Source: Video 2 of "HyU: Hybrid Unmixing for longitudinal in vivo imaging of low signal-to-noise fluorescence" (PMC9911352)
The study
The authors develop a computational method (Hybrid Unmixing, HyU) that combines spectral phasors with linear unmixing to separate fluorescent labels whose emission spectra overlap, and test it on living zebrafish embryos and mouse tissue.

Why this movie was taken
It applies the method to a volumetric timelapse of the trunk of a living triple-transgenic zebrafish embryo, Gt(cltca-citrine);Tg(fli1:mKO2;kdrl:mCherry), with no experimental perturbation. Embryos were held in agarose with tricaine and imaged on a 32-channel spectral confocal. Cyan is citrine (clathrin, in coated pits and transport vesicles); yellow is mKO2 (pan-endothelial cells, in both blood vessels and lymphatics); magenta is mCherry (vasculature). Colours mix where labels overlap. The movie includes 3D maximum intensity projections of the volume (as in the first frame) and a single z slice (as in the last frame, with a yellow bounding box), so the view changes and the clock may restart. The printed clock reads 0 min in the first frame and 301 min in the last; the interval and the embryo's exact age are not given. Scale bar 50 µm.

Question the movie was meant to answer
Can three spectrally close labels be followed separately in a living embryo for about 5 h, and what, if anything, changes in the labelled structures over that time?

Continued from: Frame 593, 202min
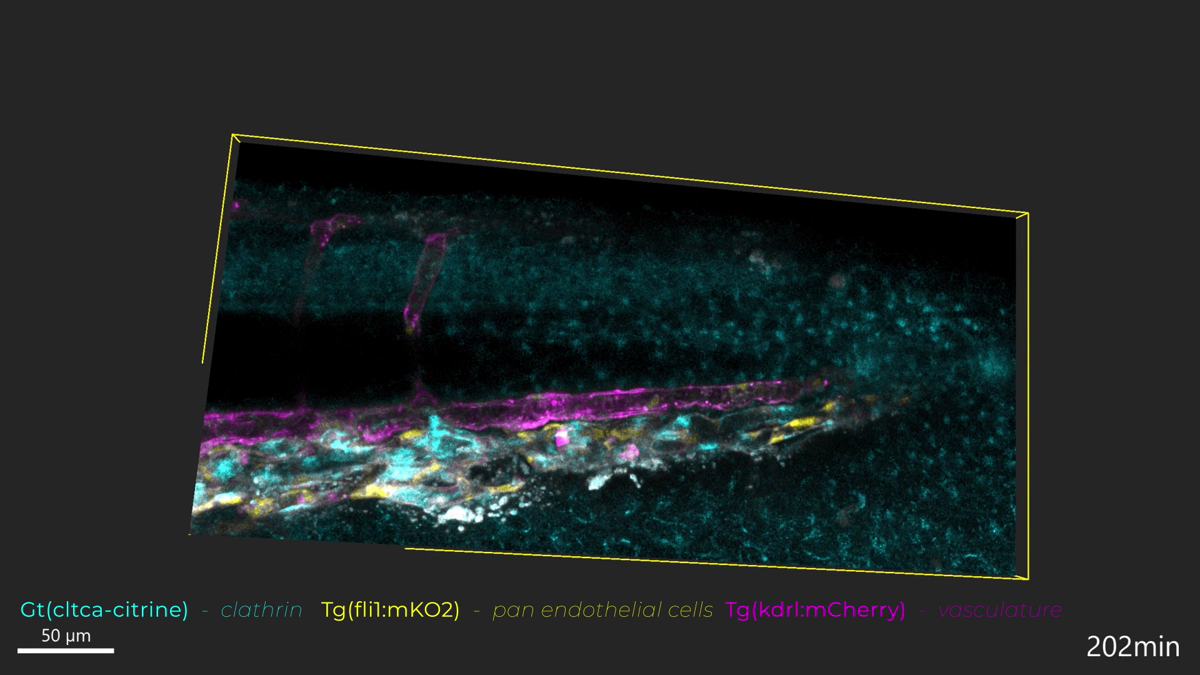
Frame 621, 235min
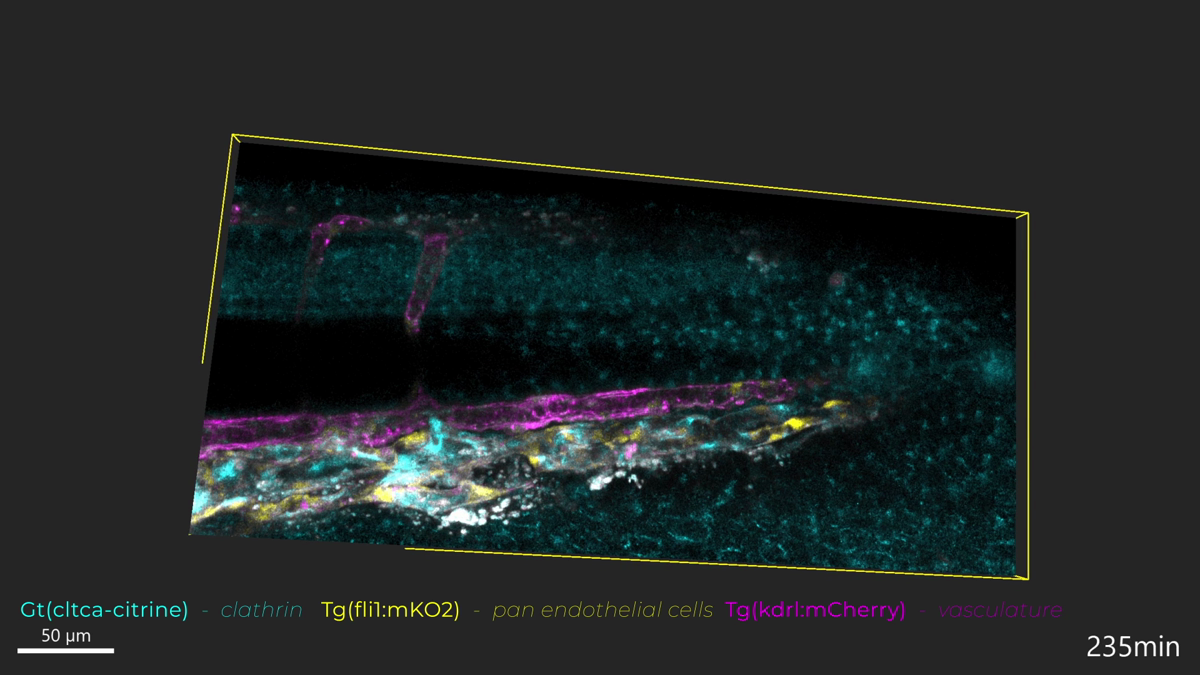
The caudal vessels keep their layout, while kdrl:mCherry-positive cells in the plexus come and go. All of this happens in one new volume between 218 and 221 minutes. The compact body just below the artery disappears after a single volume, so it was not lodged there; a migrating progenitor or macrophage, a passing blood cell or a depth change would each fit. The paler body about 35 µm tailward becomes irregular again, so its rounding at 202 was short-lived, or the slice now cuts it differently.

The fli1:mKO2-positive cells at the plexus's tail end go from elongated to more compact, and the artery's tail end shortens by about 20 µm. Because both change together, a shift of tissue through the slice is likelier than endothelial rounding or regression.

Dorsally, the tip of the kdrl-positive arch reaches further tailward, and a very faint line may already bridge toward the next intersegmental vessel. This could be two segments approaching each other to form the dorsal longitudinal vessel, or an existing bridge entering the plane. The venous-looking vessel's clathrin-citrine-rich root and the granule-filled pocket persist.

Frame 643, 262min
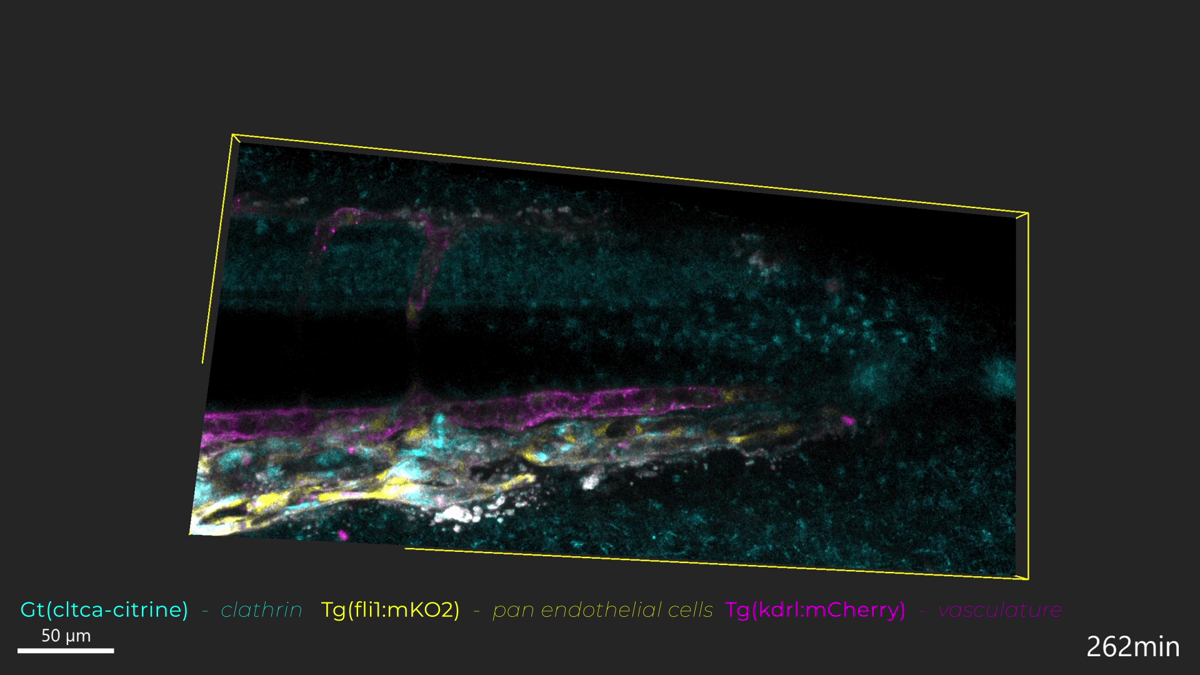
The plexus's ventral endothelial cells now line up as a nearly continuous channel wall. The change comes in two volumes, by 242 and by 262 minutes. In the first, an fli1:mKO2-rich strand reaches tailward beneath the granule-filled dark pocket; in the second, it joins brighter strands running to the anterior edge. Their low kdrl:mCherry suits venous endothelium. Alignment and fusion into a larger vein is plausible, but well over 100 µm of wall appears too fast for growth, so a tilt bringing an existing wall into the slice is likelier.

Dorsally, the kdrl-positive arch now meets its neighbour, faintly at 242 and clearly by 262, so a link that was barely detectable at 221 strengthens over successive volumes. It is probably part of the dorsal longitudinal vessel. A gradual joining of endothelial cells would produce this sequence, although slow drift through the slice would too.

By 262, compact kdrl-positive bodies lie in the fin fold below the anterior plexus and at the plexus's tail end, matching the projection. They are therefore in one plane, outside the artery, and macrophages remain plausible.

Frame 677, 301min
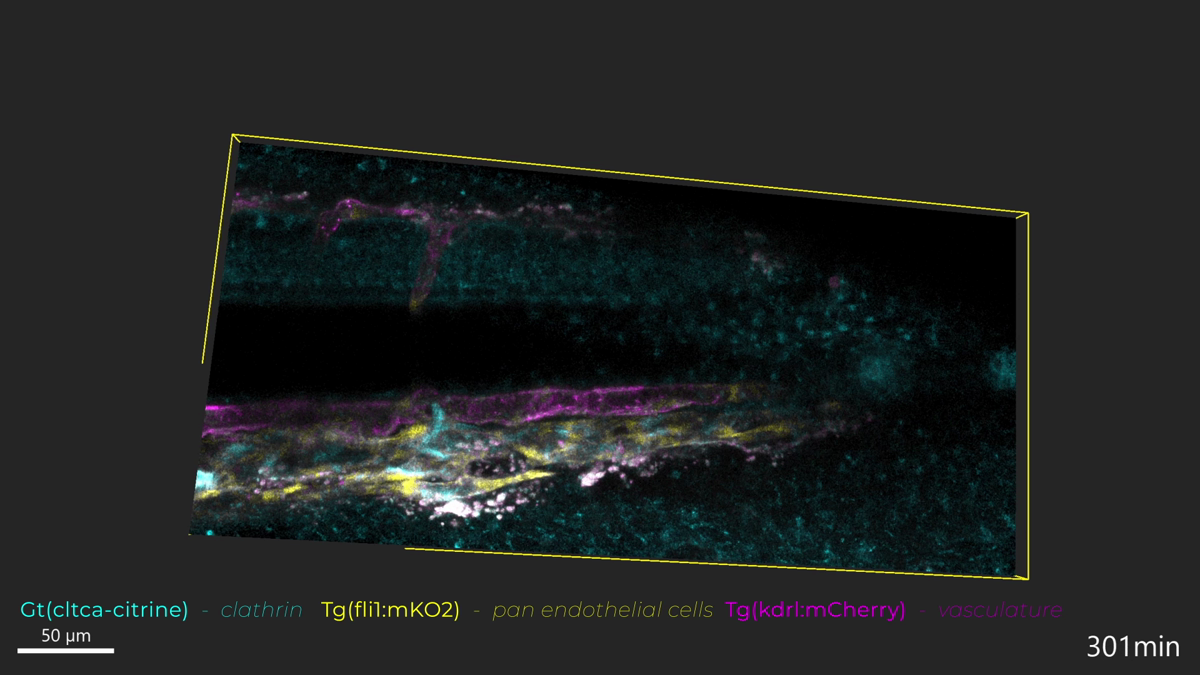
The embryo ends with its caudal vessels laid out as before, while isolated kdrl:mCherry-positive cells keep appearing and leaving. In the new volume by 281 minutes, at least two such bodies lie in the fin fold beyond the vessel tip, and the one below the anterior plexus is gone. By 301 the fin-fold bodies and the one at the tip are gone too. The projection shows bodies redistributing at similar times, so mobile macrophages remain plausible, though a single plane cannot track them.

The anterior fli1:mKO2-rich wall disappears in one step and only partly returns, which supports a tilt rather than vessel fusion. A row of pigment-like granules lies along that level. The dorsal kdrl-positive connection persists and looks more continuous, and the venous-looking vessel's clathrin-rich root and the dark pocket remain.

The artery's displayed kdrl:mCherry has fallen to well under half its starting level, probably through bleaching and drift, since the outline of the vessel remains. Over 5 h, the three labels mostly stay distinguishable, except in the all-channel granules. Plexus remodelling and pigment-cell maturation are plausible; sprouting or regression is not demonstrated.

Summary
Blood in the embryo's tail leaves through a kdrl:mCherry-rich caudal artery and returns through a fli1:mKO2-rich venous plexus, with intersegmental vessels running dorsally between somites. A new volume appears about every 20 minutes and is held in between, so only stepwise changes can be read.

The artery and overall vessel layout persist for about 5 h. From 0 to beyond 300 min, the plexus goes from a mesh with wide pockets to longer, more parallel channels, consistent with endothelial remodelling; in other work ventral plexus loops are lost as the caudal vein forms (PMC8318303). Granules positive in all channels, probably pigment cells, brighten mainly between 40 and 102 min and more slowly afterwards. Compact kdrl-positive bodies beneath the plexus and in the fin fold appear, change form or disappear, notably at 101, 142 and 262–321 min; macrophages or blood progenitors are plausible. A branched clathrin-citrine-rich cell becomes conspicuous above the artery from 141 min and later changes shape. A dorsal connection strengthens at 221–301 min in the slice and is seen at 241 and 321 in the projection, but may simply have come into view. The anterior intersegmental vessel fades by 40–81 min, yet kdrl-positive limbs reach the artery there at 321. Depth drift, tilt and stitching seams prevent firm claims of sprouting or regression.

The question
The movie answers this partly. The labels remain largely distinguishable: the artery is kdrl-rich, the plexus fli1-rich, and clathrin-citrine marks surrounding cells at 0, 213 and 301 min. Signal strength is not stable, however. The artery's displayed mCherry falls by more than half by 282–301 min in both views and rebounds at 321 in the projection, while display brightness changes even within held volumes. Bleaching and display scaling therefore limit any reading of reporter levels. Separation is least certain in the near-saturated anterior plexus at 0 min and in the all-channel granules. The artery also shows little mKO2 although fli1 is pan-endothelial; weak expression or misassigned signal could explain this. Without single-label controls, unmixing accuracy cannot be judged here. The clearest biological change is granule brightening; plexus remodelling is likely, and cell movement is plausible. Tricaine is a further caveat, because flow-lowering doses compromise caudal-vein pruning (PMC8318303).

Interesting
1. One intersegmental vessel joins both artery and plexus. In other zebrafish work, such three-way connections are a normal step before either the arterial limb or the venous sprout is lost (PMC6737902), and venous cells then move in from the vein (PMC6294260). I am fairly confident of the dual connection. Its plexus-linked limb goes from mKO2-rich to citrine-dominated, but mainly because mKO2 fades; citrine does not clearly rise, and the mixed label returns at 321 min, so rising endocytosis is not supported. Caudal-vein scavenger endothelium does take up circulating particles (PMC9665412), so tracer uptake and flow imaging with a venous reporter would be worth doing.

2. The granules gain signal in all channels along dorsal and ventral bands, probably as pigment cells mature. I am moderately confident. Unlabelled siblings and pigment mutants would separate autofluorescence or reflection from reporter expression.

3. The kdrl-positive fin-fold bodies might be macrophages that inherited or engulfed mCherry, or progenitors that left the plexus. Nearest-neighbour shifts fit the 2–3 µm per minute measured for tail macrophages (PMC6413720). Confidence is low, because volumes are too sparse for tracking. Imaging every minute with a macrophage reporter, plus photoconverting endothelium, would distinguish these origins.

